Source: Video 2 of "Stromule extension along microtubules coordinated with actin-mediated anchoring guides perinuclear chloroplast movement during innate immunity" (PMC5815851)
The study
The authors film stromules (thin stroma-filled tubes that emanate from chloroplasts) in leaf epidermal pavement cells of Nicotiana benthamiana, and test how microtubules and actin filaments relate to their behaviour and to chloroplast movement.

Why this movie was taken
It is part of the basic description of stromules and microtubules imaged together; no drug or immune trigger is mentioned for it. First half: transgenic NRIP1-Cerulean (cyan, chloroplast stroma including stromules), transiently expressed EB1-Citrine (yellow, microtubules; often stains them evenly here rather than only their ends) and chlorophyll autofluorescence (red). Maximum intensity projections of confocal stacks, 120 images 8.1 s apart; clock printed, scale bar 10 µm. Second half, shown afterwards: output of automated tracking, with microtubules in grey, computed outlines in blue, and dots for detected stromule tips mapped over the time series (green, scored as associated with a microtubule; red, scored as not associated). No clock is visible in the last frame.

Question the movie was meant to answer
How do stromules and their tips change shape and position over time, and what relation, if any, do they have to microtubules?

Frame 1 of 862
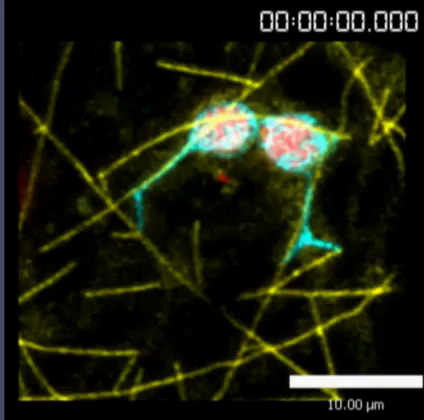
The outer cytoplasm of a leaf pavement cell holds two chloroplasts among cortical microtubules, and each chloroplast has sent out a stromule, a thin tube of stroma bounded by the envelope. NRIP1-Cerulean fills the stroma and runs out into both tubes, while chlorophyll stays in the bodies, so the thylakoids have not entered them. EB1-Citrine coats whole microtubules here, so it shows where the tracks lie but not which ends are growing. In other work, stromules extend, retract, bend and branch within minutes. Microtubules, actin and their motors have all been proposed to pull or anchor them, and the movie will test how far tube and tip movements follow microtubules.

Both stromules are already extended, roughly 8 µm long on the left chloroplast and 5 µm to the fork on the right one. The left tube lies along a microtubule, then kinks away across a gap, and its tip meets another filament. The right tube follows a microtubule and forks: one arm continues along that filament, while the other reaches the end of a different one. Bends and forks at such places suggest attachment and tension at several points, but one projected frame cannot separate true contact from overlap in depth, or show whether microtubules guide, pull or merely hold the tubes.

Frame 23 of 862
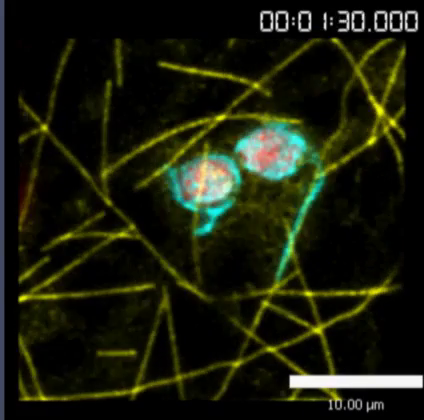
The two stromules behave in opposite ways, as if held by microtubules for different lengths of time. On the right chloroplast, the side arm retracts within 30 s as the microtubule at its tip shortens, so it has probably lost an anchor. The other arm lengthens along its microtubule, then its tip stays put. When the body later shifts about 2 µm away, the tube remains aligned and bends near its base where microtubules meet, which favours attachment along its length.

The left stromule peels off its first microtubule by 30 s while its tip advances about 2.5 µm along the crossing one. A nearby microtubule grows about 6 µm over the interval, and the tube kinks against it at 1:15. By 1:30 the tip has let go and the tube has collapsed to a stub near that filament, while the body has jumped over 2 µm in the tube's direction. Tip-anchored pulling could explain this, but so could actin-driven movement or streaming, since actin is unlabelled.

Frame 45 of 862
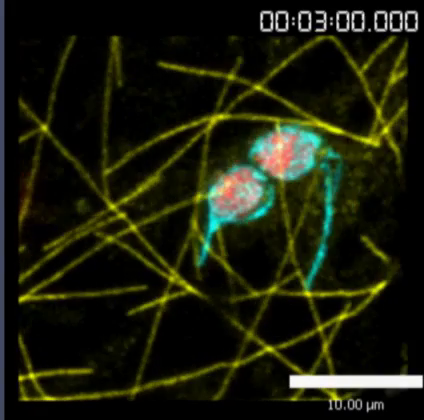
Stromules can let go of one microtubule and take up another within seconds. The left chloroplast absorbs its stub by 1:45, and stroma bulges briefly toward its neighbour at 2:00 but retracts by 2:15. A new tube then emerges on a microtubule at 2:30 and reaches about 3.5 µm by 3:00. Its tip advances about 2.5 µm along that filament while the body shifts about 1.7 µm sideways, across the tube rather than away from its tip, so this lengthening is not just a fixed tip being stretched.

The right stromule keeps its alignment until 2:15. At 2:30 it kinks where two microtubules cross, and by 3:00 its shaft has swung off the first track, its tip about 2 µm away where the second meets another filament. Microtubules at its base bend disappear meanwhile, but the track's lower part persists, so loss of that part did not cause the release. Attachment along the shaft therefore looks reversible; the tip may be held at the new crossing. Unlabelled actin or streaming could supply the sideways force.

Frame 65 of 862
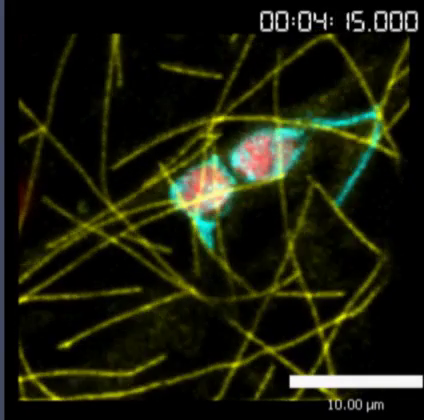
The right stromule is now pulled from its middle while its tip holds, which supports the earlier idea of a tip anchor at the crossing. Between 3:00 and 3:45 the tip stays there as the tube's elbow moves outward. A short side branch reaches a microtubule at 3:30, and by 3:45 the elbow sits among those filaments and the tube measures about 16 µm. The anchoring microtubule shortens from its far end by 3:45 but still lies beneath the tip, so its loss alone does not explain the release by 4:00. The slack tip then recoils about 6 µm, reaching a newly grown microtubule that the shaft had already crossed, probably a fresh catch point. The elbow advances further, to a filament junction.

The left stromule collapses into a stromal bulge at 3:45, then forms a pointed protrusion by 4:15. Both bodies drift away from the right stromule's elbow, so that tube is not towing them; unlabelled actin could move bodies or elbow.

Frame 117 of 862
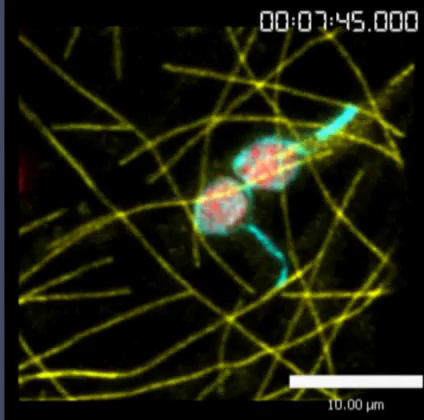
The left stromule now extends along one microtubule and transfers to another, the clearest sign yet of guidance. Its pointed protrusion lengthens along a microtubule from 4:15 and curves onto a crossing one by 6:00. Its tip then runs along that second filament, about 3.5 µm in all by 6:45, and has slid nearly 2 µm back by 7:45, so it is not fixed there. Meanwhile the shaft swings nearly 4 µm off the first track. That track persists, so shaft attachment again looks reversible, and the bowed tube suggests a sideways pull, perhaps through actin. At 5:15 a second, thinner stromule also lies along another microtubule on the body's far side, nearly 4 µm long, but it has withdrawn by 5:45.

The right tip leaves its suspected catch point within 15 s, so any hold there was brief. It then stays near the end of the curved microtubule from 4:45 to 6:15 as the elbow moves out, back and out again. After release the tube straightens, then becomes shorter and thicker, probably as stroma gathers in less length. Its tip settles on a microtubule that has grown across its path.

Both bodies shift more than 2 µm together after 6:30. Anchored stromules could pull them, but their shared movement also fits actin or streaming.

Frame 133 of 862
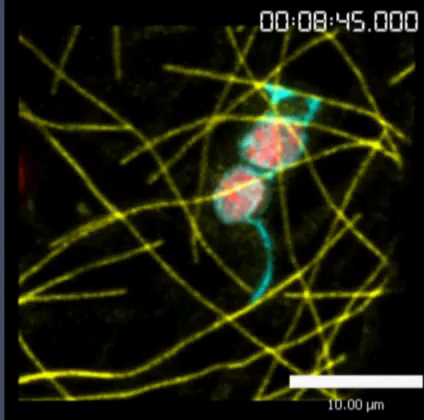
The right stromule now uses one persistent microtubule as a track. Its tip was on that filament at 7:45, and stroma then spreads sideways along it, its leading edge advancing about 7 µm by 8:45. The advance is fastest between 8:00 and 8:15, then slows near a microtubule crossing. From 8:15 the rear corner holds its place while the front keeps moving, turning a blunt tube into a bent one with angular corners on filaments. That shape suggests pulling or adhesion at several points, perhaps by motors.

The left tip keeps sliding back, about 2 µm further along its microtubule, so it travels on this filament more than it anchors there. Its tube lengthens and bows while its body moves roughly 1.6 µm the opposite way, so this stromule is not towing its chloroplast here. The right body shifts about 1.4 µm toward its own stromule's contacts, mostly after 8:30, which is compatible with pulling. Both tracks persist as neighbouring microtubules grow or disappear. Unlabelled actin could still move the bodies or help drive the tips.

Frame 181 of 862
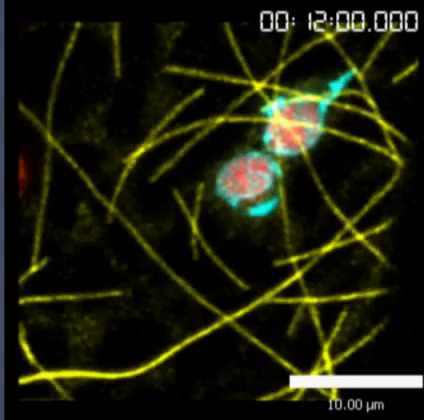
Both chloroplasts lose or exchange microtubule contacts, and the left stromule shows that detachment does not require loss of the track. Its tip still touches the thick microtubule at 9:15 but lets go by 9:45 while that filament persists. The tube shrinks to about half by 10:15, then becomes a stromal bulge beside the body. A pointed protrusion on the body's other side, aligned with a microtubule, also retracts by 11:00, before that filament has fully disassembled.

The right chloroplast's bent outline resolves into two protrusions. One tip advances about 1.5 µm along its microtubule by 9:15, then stays nearly fixed until 11:30, while the other withdraws from a crossing. A new microtubule grows past both. By 12:00 the first tip has jumped over 2 µm off its track to meet another filament.

The right body moves about 2 µm toward this stromule, mostly from 9:45 to 11:00, while its tip holds, which fits anchored pulling. The left body shifts the same way after its stromule detached, however, so actin or streaming may move both.

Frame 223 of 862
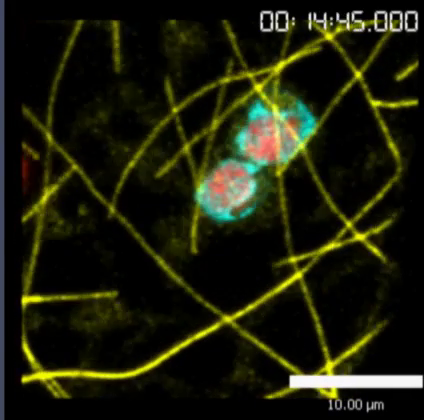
The right chloroplast loses its stromule step by step, and the last stage coincides with loss of the track. By 12:30 the tube has swung off its new contact onto a neighbouring microtubule. It then shortens to an angular corner that stays within about 0.7 µm of that filament from 13:00 to 13:45 but slides back with the body as this begins to move away, so any anchor there was weak. By 14:15 this microtubule has disassembled there and the corner has become a blunt shoulder of the body. Loss of an anchor fits the timing of that final rounding, but the stromule had already shortened, and earlier releases from intact tracks show such loss is not required. A newly grown microtubule now runs past this shoulder, and a short point of stroma persists beside other filaments.

The left chloroplast's bulge shrinks, and a brief point at 13:15 retracts within 30 s.

Both bodies shift roughly 2 µm together, largely after 13:00 and away from the shrinking stromule. That stromule cannot be pulling them, so a shared force, perhaps actin or streaming, is likelier here.

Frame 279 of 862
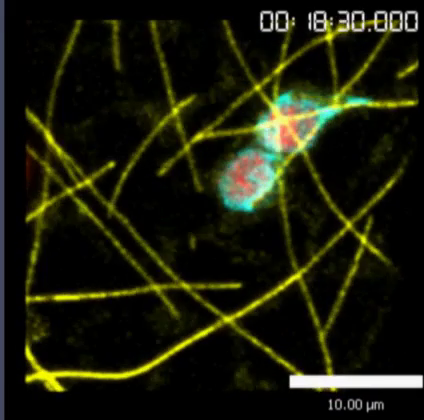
The right chloroplast builds a new stromule on a microtubule that grew to meet it. The filament's growing end touches the stromal shoulder by 16:00 and crosses the body by 17:45, when the shoulder has sharpened into a point on it. By 18:30 the stromule is about 4 µm long, its tip having advanced nearly 3 µm in 45 s along the filament's older part. The tip therefore moves opposite to the filament's growth and is not riding its growing end. If that end is the plus end, a minus-end-directed motor could be pulling, though actin could also drive it.

The left chloroplast forms only a short corner on another newly grown microtubule. The corner is sharpest at 17:15 and blunter by 17:45, before the filament shrinks back, so contact alone does not sustain a stromule.

Both bodies shift about 1.4 µm toward the new stromule after 17:15. It could be pulling its own chloroplast, but the neighbour's equal movement suggests close coupling or a shared force such as actin or streaming.

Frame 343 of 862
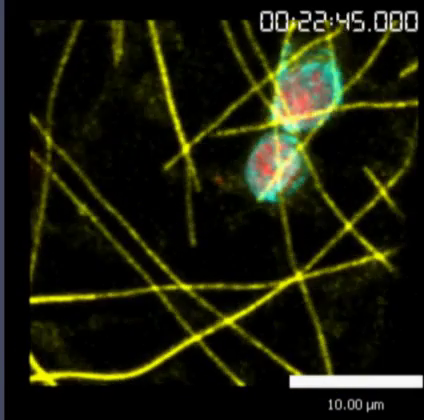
The right chloroplast exchanges one intact microtubule for others, then appears stretched between two contacts. Its stromule leaves the persistent first track, shows as a corner on a second filament at 19:00, and by 19:15 lies along the microtubule that crossed its base. Its tip is now at least 5 µm from its former place, at the edge of the visible field. The tube stays extended there until 21:15, which suggests another temporary anchor, and its body moves about 1.4 µm toward it by 19:45. A second stromal point forms on the opposite side by 20:30, where two microtubules cross below, giving the chloroplast a drawn-out shape.

By 22:00 the upper tube has collapsed to a corner although its track persists. The body shifts about 0.5 µm toward the lower point, as recoil under tension would predict. By 22:45 that point has released too and the body has moved about 1.7 µm the other way, while thin stroma lines two microtubules ahead.

The left body moves too, about 1.3 µm by 19:15 and 1 µm at the end, without a clear stromule of its own leading. Contact with its neighbour could drag it, but actin or streaming could move both.

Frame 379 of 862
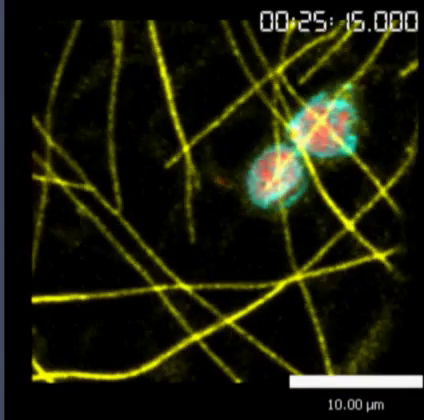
The right chloroplast loses its leading contacts, falls back and swings round its neighbour, and begins forming new ones. The thin stroma lining two microtubules ahead has withdrawn by 23:15, although the left of these filaments persists. From 22:45 to 24:00 the body moves nearly 2 µm, about half of it after that withdrawal, and by 25:15 it has turned about 20° around the other chloroplast. A stromal point on the end of the horizontal microtubule sharpens at 23:30, then rounds off as that filament disappears by 24:00, again as loss of an anchor would allow.

Meanwhile another microtubule grows across this chloroplast. By 25:15 one stromal corner lies on its older part, pointing against the direction of growth as the earlier new stromule did, and another follows a persistent crossing filament. Growing ends therefore need not pull stroma out; they may lay down track used afterwards.

The left chloroplast moves less than 1 µm and stays rounded, even though a microtubule grows roughly 8 µm beyond it by 24:45 and vanishes within 30 s. Its smaller shift argues against equal streaming; recoil or actin could move the right body.

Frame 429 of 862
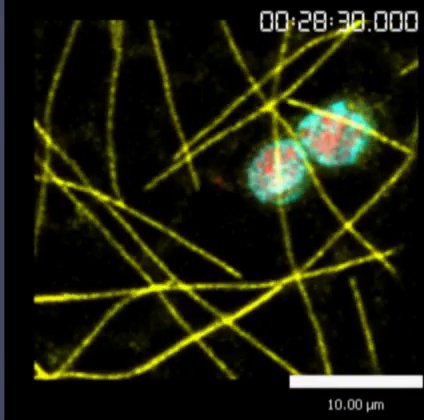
The right chloroplast loses both stromal corners as the microtubules beneath them disassemble, so neither contact becomes a stromule. The older crossing filament retracts off the body to the upper corner by 25:45, and by 26:15 it has vanished and that corner is blunter. The filament that had more recently grown across the body then shortens back from its growing end. At 26:15 the lower stromal point still sits at its remaining end, and by 26:30 both are gone. This fits loss of anchors, though both could simply be withdrawing in the same period.

New track does not restore the stromules. A microtubule growing in from the far side reaches the body by 26:15 and crosses it by 27:45, yet the stroma makes only a blunt corner where the filament enters and a brief one away from it near 27:30. On the left chloroplast a filament emerges at an angle from an existing one, probably by branching nucleation, reaches about 6 µm by 28:00 and disappears within 30 s without drawing stroma out. Contact is therefore insufficient here; a motor, adhesion or actin may also be needed. The left body stays within 0.5 µm of its earlier place, while the right one moves as much as 2 µm before ending about 1 µm away.

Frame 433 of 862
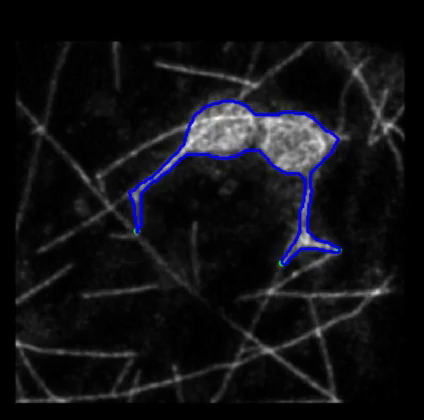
The chloroplasts have not suddenly regrown their stromules. The tracking sequence returns to the start of the series, when the left tube is bent and the right one forked, so the nearly rounded bodies at 28:30 are the later state.

At this starting point all three stromule tips are scored as associated with microtubules. The left tip lies on the filament across the gap from its kink, one arm of the fork lies along a filament, and the other meets a microtubule end. This automated scoring supports the earlier reading that bends and forks occur where tubes are held at several points, with tips as likely anchor sites. It still measures proximity in a projection, not attachment or force, and tubes crossing such a dense network will sometimes meet filaments by chance: about a quarter of the open cytoplasm here lies within 0.3 µm of a microtubule. Contacts along the shaft go uncounted, and the pointed corner of the right body carries no score yet.

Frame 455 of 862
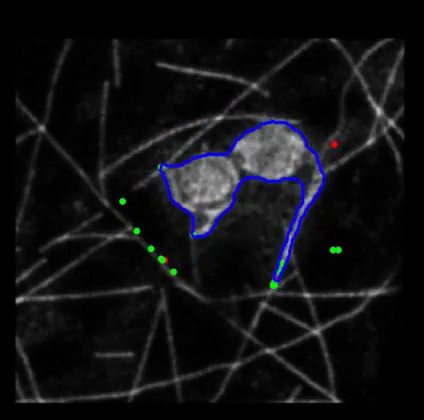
The tip map adds a history to these stromules: the left tip slides along one microtubule instead of wandering through open cytoplasm. Its scored positions advance about 4 µm along that filament, quickly at first, then with a pause, then one more step as the shaft kinks against a nearby newly grown microtubule. Near the start its kink also pushed out a short branch, scored as associated where two microtubules cross, which then disappeared. Only after the last step does the tip let go, and the tube collapses while the body jumps about 2 µm toward where it had reached. This order fits a tip held under tension, although actin could supply the pull.

On the right, the side arm retracts despite an associated score, while the tip aligned with its microtubule persists. The body's pointed corner is now scored too, as unassociated, and soon rounds off. The left body's new corner and stub both score as associated.

Association therefore accompanies guidance but does not guarantee persistence. One unassociated score lies right beside an associated one, showing that the classification depends on small distances.

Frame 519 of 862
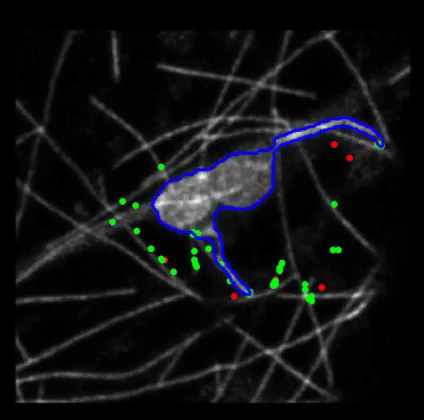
Stromule tips seem to alternate between holding on microtubules and quick, often unassociated, transfers between them. The right tip leaves a tight cluster of associated scores along its first track, then another about 2 µm away at the microtubule crossing, as a catch and hold would produce. After release it passes one unassociated position and recoils to a single associated one, which supports the brief catch suggested earlier. It is scored as unassociated on its way to the curved microtubule, where it is associated again.

The left tip's associated positions follow one microtubule and curve toward the crossing one. It scores unassociated on arrival, then associated about 1 µm further on, consistent with a moment of free movement before recapture. The left body's short-lived second stromule is associated at both of its tip positions along the filament on the far side, yet it withdraws at once.

The right stromule's short side branch is scored as unassociated although it meets a microtubule in the projection, so overlap alone does not decide the score. Its site nevertheless becomes the elbow, so actin or another unlabelled contact may pull there. The scores cannot distinguish this, and overlapping dots hide how long each hold lasted.

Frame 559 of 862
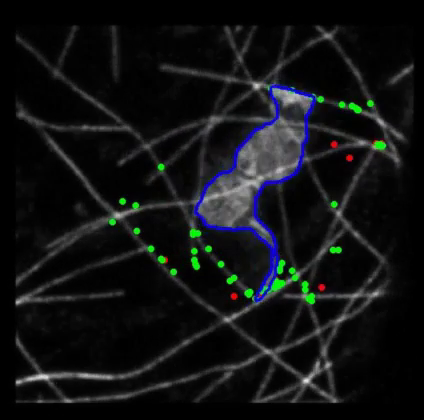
Microtubules now appear to carry both tips in bursts, and the left tip even reverses. It transfers to the crossing filament, advances about 3.5 µm one way, then slides back nearly as far, with associated scores throughout. A single motor on one filament would not normally reverse, so opposing motors, antiparallel filaments, elastic recoil or actin may be involved. The return piles scores beside the place where the right stromule's tip held near the start, perhaps a recurring catch point, although the filaments are dense there.

The right tip holds in a tight associated cluster while its elbow sharpens, then releases and recoils. Its scores bunch on the next filament, then space widely as the front runs over 5 µm along it. The front flattens between two associated corners, as several contacts would produce. Both bodies shift nearly 3 µm toward this side, largely before the fastest run, so the run itself did not start that movement.

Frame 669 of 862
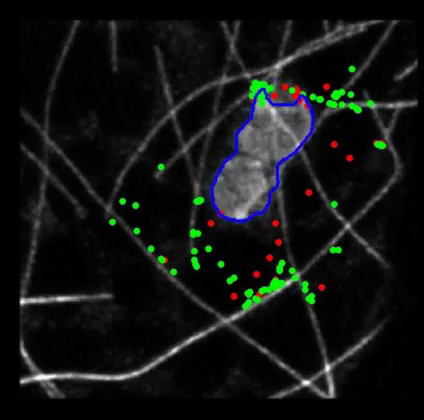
Tip detachment leads into retraction: the left stromule straightens while its tip still holds the thick microtubule, then collapses into the body, leaving a string of unassociated scores across the gap. The filament persists, so the tip let go of an intact track, and the scores on either side of that moment fit an anchor that had opposed retraction. Both bodies edge further toward the right stromule as it collapses, which recoil from lost tension could explain, though that drift began earlier.

The left body's later brief corner is scored as unassociated and soon rounds off. On the right, one tip builds a dense associated cluster where microtubules cross. The other leaves its track, scores as associated on a neighbouring filament, then shrinks to a corner that rounds off through several unassociated scores. The microtubule along that edge has disassembled, yet a point of stroma remains beneath the cluster, so other filaments or actin may hold it. Scores from such shallow corners probably inflate the unassociated count.

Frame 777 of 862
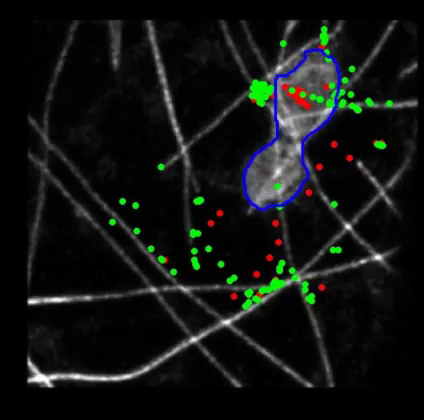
The right chloroplast trades a long-held contact for a run of new ones, and the scores trace the steps. Its dense associated cluster gains a few more scores, then that point withdraws through an unassociated one while the arched filament there still stands, another release from intact track. The new stromule then leaves associated scores for about 3 µm along the horizontal microtubule. Its tip next scores as associated on an intervening filament almost 4 µm away, and then on a third one beyond it, over 7 µm from the first in all. With no unassociated score between, the stromule seems to pass from filament to filament, though steps shorter than the frame interval would be missed.

There, associated scores bunch within about 2 µm while the tube stays taut and tapered, as an anchor under load would produce. It then collapses through an unassociated score, and the body advances over the tube's former base, narrowing the junction with its neighbour. The body moves toward the former contact, not away from it, so simple recoil does not explain this; new contacts ahead, scored as associated on two filaments, or actin could pull. The shared outline cannot score the opposite point against the neighbour.

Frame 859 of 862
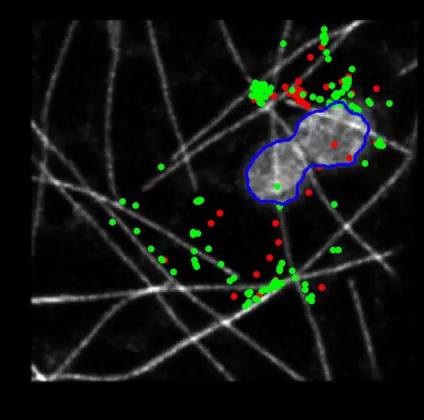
The right chloroplast ends with short-lived contacts instead of a stromule, and the scores agree that corners gather where microtubules lie. After its leading contacts go, its body swings roughly 35° around its neighbour, which stays almost in place, so the two probably remain tethered and equal streaming of both bodies is unlikely. One corner builds a row of associated scores for about 1 µm along the older crossing filament, then rounds off once that filament has withdrawn. Another scores as associated near the shrinking end of the filament that had more recently grown across the body, and both are then lost, as fading anchors would predict.

The side of the body facing the next incoming microtubule scores as associated where that filament enters, but stays blunt. A later corner forms away from this filament, scores as unassociated and disappears quickly; actin or an outline error could explain it.

Overall, associated scores follow tracks and cluster at holds, while many unassociated ones mark transfers, retractions or shallow corners. That supports guidance and reversible anchoring, but without an actin label or a chance-overlap control it cannot show what supplies the force.

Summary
Stromules, which are stroma-filled extensions of the chloroplast envelope, explore the cell by catching microtubules, sliding along them, letting go and catching again. At 0:00 two neighbouring chloroplasts each carry a stromule, one kinked and one forked. The left tube collapses by 1:30 and a new one emerges on a microtubule at 2:30. The right tube leaves its track, reaches about 16 µm by 3:45, then recoils. The left stromule lengthens from 4:15, changes microtubules and slides both ways along the second, while a thinner one appears on its far side for under 45 s (5:15). Near 8:00 the right stromule spreads about 7 µm along one filament. The left stromule collapses by 10:15 and the right rounds up by 14:15. A new right stromule extends by 18:30, passes to two further microtubules by 19:15 and collapses by 22:00. Afterwards, short corners form and fade. The pair stays together while rotating and moving several micrometres. The clock steps exceed the stated 8.1 s interval, so real rates may be nearly twice as fast.

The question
Partly. Stromules extend, bend, branch, slide and retract within minutes, and their tips often follow or pause on microtubules. Frames 117, 133 and 279 show guidance along filaments, and frames 65 and 181 show tips holding before release and retraction. In the tracking (frames 433–859), associated scores line up along filaments and cluster at holds, while many unassociated scores mark transfers, retractions or shallow corners. This supports guidance and reversible anchoring. It does not show that microtubules supply the force: tips also leave intact tracks, contact often draws out no stromule, and bodies move both toward and away from tips. Actin is unlabelled, as is the endoplasmic reticulum, whose contacts also move and shape plastids in other work [PMC10726010]. Chance overlap is uncontrolled: about a quarter of the open cytoplasm lies within 0.3 µm of a microtubule in the projection.

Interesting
A new stromule advances opposite to the growth of its microtubule (17:45–18:30), and a later corner points the same way. A minus-end-directed kinesin could pull it, perhaps of the kinesin-14 family, which is numerous in land plants that lack dynein [PMC5852081]. I am moderately sure of the direction but unsure of the motor. Marking plus ends clearly and silencing candidate kinesins, including KIS1, reported as necessary for stromules in immunity [PMC12608775], would test this.

The left tip advances about 3.5 µm along one microtubule, then slides all the way back (about 5:45 to 9:15). Opposing motors, antiparallel bundles or elastic recoil could explain this. I am fairly sure of the reversal. Faster imaging, polarity markers and laser cutting of the tube would separate these.

The two chloroplasts stay paired while rotating, and late on one swings roughly 35° around the other. They may be tethered, so a stromule on one could move both. I am confident of the pairing but not of a tether. Optical tweezers, actin imaging with depolymerisation, and electron microscopy of the junction would test this.

